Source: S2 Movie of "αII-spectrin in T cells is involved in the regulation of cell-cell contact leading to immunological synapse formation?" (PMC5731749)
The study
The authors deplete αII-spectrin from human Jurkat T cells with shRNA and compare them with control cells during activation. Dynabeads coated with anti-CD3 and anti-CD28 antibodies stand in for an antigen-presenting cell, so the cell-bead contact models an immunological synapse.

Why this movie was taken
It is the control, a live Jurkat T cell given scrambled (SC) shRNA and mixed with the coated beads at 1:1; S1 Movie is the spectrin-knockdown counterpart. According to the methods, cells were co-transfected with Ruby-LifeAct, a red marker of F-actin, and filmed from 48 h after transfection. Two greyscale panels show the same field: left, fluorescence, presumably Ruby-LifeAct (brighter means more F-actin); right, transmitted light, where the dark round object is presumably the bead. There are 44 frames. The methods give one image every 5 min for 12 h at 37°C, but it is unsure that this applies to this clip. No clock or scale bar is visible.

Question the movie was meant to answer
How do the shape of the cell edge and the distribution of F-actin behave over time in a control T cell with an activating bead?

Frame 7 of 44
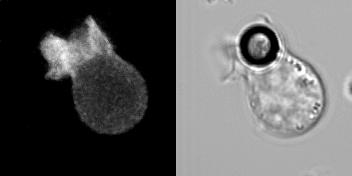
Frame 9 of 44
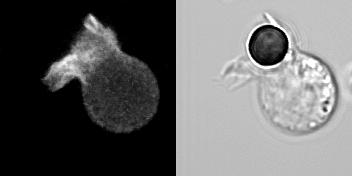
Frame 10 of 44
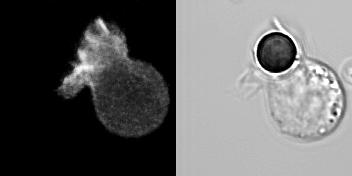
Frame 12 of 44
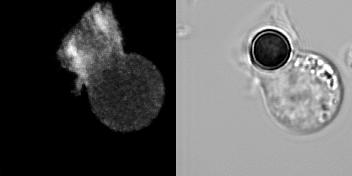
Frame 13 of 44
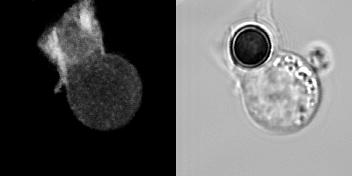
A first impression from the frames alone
The separate bead swings add up to a largely one-way turn of roughly a quarter circle. Seen: comparing bead and body centres by eye, the axis turns from steeply oblique at frame 7, through nearly horizontal around frames 35-39, to the opposite oblique side at frame 44, about 80-90 degrees overall. There is a small reversal between about frames 19 and 26. The notes described individual swings as a flexible hinge but not this net direction. Granules near the bead seem to keep roughly the same side relative to it. Inference: the whole conjugate may be rolling, or the actin front may push or pull asymmetrically on the substrate. Chiral actin organisation is a more speculative cause.

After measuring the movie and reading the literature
Cell and bead turn together, quarter turn
In 1 of 1 control film a T cell and its stimulating bead turn together by about a quarter circle, mostly late, and the 1 spectrin-depleted cell filmed turns about as far the same way without a large actin front; what drives the turn is untested.

The cause of this turn is untested. Two cells were filmed, neither was fixed, unstimulated, bead-free or actin-inhibited, and the frame interval is unclear.

The turn itself is real in the one control cell. The line from the cell body to the bead goes from 119° at frame 7 to 206° at frame 44, about 86° counterclockwise, and a second body centre agrees. It is less steady than described. Frame 7 is the minimum, and from frame 1 the gain is 70°. Frames 1-26 net about -3°, and frames 27-44 hold +70°. Compared with a random walk of the same step size, the net turn is larger than expected (p = 0.03 from frame 1) and the motion superdiffusive, so there is moderate evidence of drift.

The camera is not responsible in the last six frames, where debris stays in place and turns slightly the other way. Frames 24-38 offer no usable landmark.

In 2 of 2 cells the body turns with the bead. In the control, texture follows the bead over the 28 of 43 steps that match well (54° against 61°). In the knockdown, actin texture follows over 30 of 30 steps, but covers 59° of the bead's 81°, and transmitted-light texture 35° of 66°. The bead is not simply sliding over a still cell, yet some sliding or change of shape is likely in the knockdown. Tilt is possible too, since the bead-body distance shrinks in the control.

The knockdown cell turns about as far, the same way, without a large actin front. In the control, the direction of the front does not predict the next turn. A steering actin front is therefore poorly supported, by a crude test. Agreement in direction between two cells happens by chance half the time, so chirality has no real support.

My explanation is inference: slow drift of a weakly anchored conjugate through flow, shape change or migration. Thermal turning alone fits less well, because the net turn exceeds the diffusion null in both cells, although the knockdown's exponent is compatible with it.

The source paper counts lamellipodia from these movies; its figures, both supplementary figures and the passages read show no turning. The nearest opened papers concern T cells pushing and pulling beads and chiral rotation of epithelial cells. What remains new is a description of two cells, so I score it low.

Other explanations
1. Pure thermal turning (12%). For: knockdown exponent compatible (p = 0.16). Against: net turn too large for the measured steps in both cells (p = 0.03, 0.003).

2. Actin front steers the conjugate (12%). For: a bright front is present and bends past the bead. Against: its angular offset from the bead axis does not predict the next turn (r = 0.07, -0.07, -0.07, -0.24 at lags 0-3, all p > 0.13), and the axis shows little net turn while the front is bright; the 1 knockdown cell turns without a large front, though it has small spikes and tufts. The offset measure is crude and no actin inhibition was done.

3. Bead slides over a still cell (4%). Against as the whole cause: body texture turns in 2 of 2 cells. A partial contribution is not excluded.

4. Intrinsic chirality (5%). For: 2 of 2 cells turn CCW with net drift. Against: chance agreement is 1 in 2; no net turn for 26 of 44 control frames.

5. Camera or stage rotation (2%). Against: debris counter-rotates in frames 39-44. Untestable in frames 24-38. The fixed stripe pattern says nothing about stage rotation.

Flow is included in the best explanation. For: loose objects move between frames. Against: the debris cluster turns slightly the other way.

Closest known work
Nearest in system, opened by keyword: PMC3091878. T cells push then pull an anti-CD3 bead on a force probe, with frequent engulfment. Same: a T cell moves an activating bead, and the shrinking bead-body distance here resembles pulling. Different: axial motion of a held bead; no turning in the passages found.

Nearest in kind, opened by keyword: PMC12387757. Caco-2 nucleus and cytoplasm rotate clockwise by actomyosin; it also cites single MDCK cells in 3D that rotate as whole cells either way with a counterclockwise bias (Chin et al. 2018, not opened). Same: rotation of single cells. Different: epithelial cells, many replicates, mechanism tested.

What is left as new: only the description that 2 of 2 filmed Jurkat-bead conjugates turn 80-86° largely with the bead. No mechanism.

PMC7817186 (opened by keyword): CAR-T conjugates in 3D; passages found do not concern turning. PMC5964238 (opened by keyword): no match. PMC5299216 (search opening only): beads carried by fibroblast lamellipodia.

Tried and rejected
Pure diffusion as the sole explanation: my first report leaned on it, and the null test in a check went against it. Camera rotation: rejected for frames 39-44, untestable for frames 24-38. Front steering: no correlation. Summing all control texture steps gives 119°; rejected because several steps have r < 0.2 or reach the search limit; matched steps used instead. Bead sliding alone: rejected by co-rotating texture, but the knockdown shortfall (35° against 66°) remains unexplained. Centre bias from the actin lobe: a second centre agrees. No report of T cell-bead conjugate turning found in ten searches.

